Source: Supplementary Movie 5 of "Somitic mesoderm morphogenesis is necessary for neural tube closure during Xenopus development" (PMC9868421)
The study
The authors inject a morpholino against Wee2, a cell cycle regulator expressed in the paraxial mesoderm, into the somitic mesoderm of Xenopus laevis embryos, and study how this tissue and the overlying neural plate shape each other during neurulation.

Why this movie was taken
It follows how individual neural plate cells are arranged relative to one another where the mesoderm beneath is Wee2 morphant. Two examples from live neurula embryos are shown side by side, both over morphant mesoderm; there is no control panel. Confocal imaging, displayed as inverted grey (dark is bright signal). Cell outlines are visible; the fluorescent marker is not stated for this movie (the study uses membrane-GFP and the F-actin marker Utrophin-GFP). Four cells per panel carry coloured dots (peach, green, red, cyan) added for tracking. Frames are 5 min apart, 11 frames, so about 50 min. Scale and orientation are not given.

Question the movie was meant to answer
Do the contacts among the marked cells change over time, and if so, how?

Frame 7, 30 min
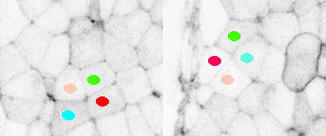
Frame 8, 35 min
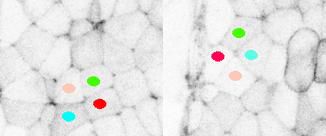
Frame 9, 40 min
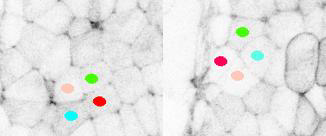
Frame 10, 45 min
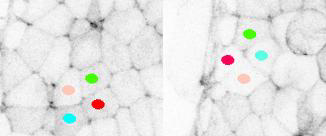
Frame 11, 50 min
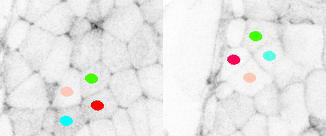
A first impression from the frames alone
The labelled cell changes from a capsule to a rounded body that moves toward the upper end of its site, then is lost as pale surfaces occupy the place: possible extrusion or exit from the sheet. Seen: a smooth capsule at 40 min; at 45 min a rounded profile displaced upward with faint lines inside it and a pale polygonal surface where the lower half was; at 50 min only a curled cortical strip and a broad pale surface. By eye the rounded profile is too large to be simply half of the capsule, so two equal daughters fit poorly. Faint internal lines could be borders of cells beneath it. Inference: the cell may have been squeezed out and lie over its neighbours, or may have ingressed. Loss of a neural plate cell is not part of the background. Focus change is a serious alternative.

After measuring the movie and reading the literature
Rounded cell may slip off frog neural plate
In one frog embryo a single actin-rich cell swells from a polygon into a smooth capsule, then within one five-minute gap a round body appears higher up and pale neighbours fill the old place, which may be a cell coming loose but cannot be separated from a change of focus in this movie.

No test available here can show that a cell left the tissue: there is no z-stack, nuclear marker, death marker or matched control. What follows is one cell and one transition in one embryo.

The cell begins as a polygon, darkens as it narrows, and becomes a thick-walled ring at 15-20 min. Between 20 and 30 min its profile grows from 816 to 1588 px2 and turns smooth and convex. At 40 min it is a capsule of about 35 x 62 px. At 45 min a circle of radius 22.7 px is centred 30 px higher. Four of five neighbouring patches move only 4-6 px sideways in that interval; the fifth could not be matched. Pale surfaces fill the lower part of the old site, the main one probably a former neighbour at full width. At 50 min a curled strip remains.

The round body has nearly the capsule's sectional area, so a simple equal division fits poorly. Ingression fits worse because the profile expands before it disappears. The best single reading, about 40%, is that the cell rounded up, bulged over its neighbours and came loose apically.

Several measurements go against this. Template matching did not follow the capsule upward; its weak best match pointed down. All five other patches matched less well at the same step than just before. The lateral strip lost contrast over frames 5-11 while the medial strip did not. The cortex had been fading since frame 5. A changing optical section, about 35%, explains these and also the early order of polygon, filled cap, ring and capsule. Mitotic rounding, 15-20%, cannot be excluded without nuclei. The body is clipped by the frame edge and joined across one five-minute gap.

Movie 4 seems to show the same embryo and probably the same cell every 30 s, although registration was weak. It stops before the loss. At least three other rounded cells are still there at its end. Loss was seen in 0 of 5 other movies opened.

The paper uses Movie 5 for neighbour exchange only. Supplementary Figure 2 crops this cell out and ends at 40 min; Figure 5D shows part of a ring without comment. The other main figures were not opened. The nearest paper opened, PMC10482390, proves apical extrusion in later Xenopus skin with side projections. What is left as new is one unproven candidate in the neural plate. A link to Wee2 was not tested. The original z-stack would settle it.

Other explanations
1. Changing optical section through the curved lateral plate, cell still in the sheet: about 35%. For: polygon, filled cap, ring, wide capsule is the order expected as a plane passes down through a dome; other rounded cells in Movie 4 persist; lateral contrast falls while medial holds; all five non-capsule patches match less well at frames 9-10. Against: four of five patches keep a 4-6 px drift, and a plane change does not easily place an outline 30 px away over neighbours. A tilted cell could do part of this.
2. Mitotic rounding, with or without division: about 15-20%. For: capsule with strong cortex; divisions occur throughout this tissue in the same laboratory's earlier work. Against: no furrow or pair seen; round body about as large as the capsule in section; pale surface lacks the label. No nuclear marker, so not excluded.
3. A different cell entering from off-frame: about 5%, not excluded.
4. Ingression: under 5%; the visible profile grows before loss.

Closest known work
Nearest opened: PMC10482390 (passages), apical and basal extrusion of multiciliated cells in Xenopus skin. Same: live exit of a cell from a Xenopus epithelium. Differs: stages 42-48, multiciliated cells, side projections that prove the exit. Left as possibly new: one candidate apical exit at neurula stage in the neural plate, unproven. PMC9340557 (passages opened): same laboratory, Xenopus neural plate; divisions quantified; the passages returned mention no extrusion. PMC6224566 (abstract only): Src-transformed zebrafish cells use mitosis-linked machinery to extrude; different cause. PMC10733383 (abstract only): apically expanded and constricted cells at the start of Xenopus folding; no exit in the abstract. Five searches found no paper describing apical exit from the neurula Xenopus neural plate; that is not proof of absence.

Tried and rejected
Watershed areas for frames 8-10 leaked and were replaced by ellipse and circle fits. Template matching of the capsule failed at frames 9-10 (cc 0.25, wrong direction). Movie 5 to Movie 4 registration peaked at only 0.50-0.62; frames 4-5 mapped to Movie 4 frames 35-37, expected 31 and 41, while frames 1-3 did not give a consistent scale. Same-embryo identity therefore rests mainly on order of events by eye. Binned intensity in Movie 4 is confounded by tissue drift. Movie 7 has curved outlines entering at the left edge, without a capsule-to-loss sequence. Movie 1 is too coarse. The left panel keeps its signal, which argues against a display change common to both panels but does not exclude bleaching in the right embryo; the stable medial strip there argues against that.

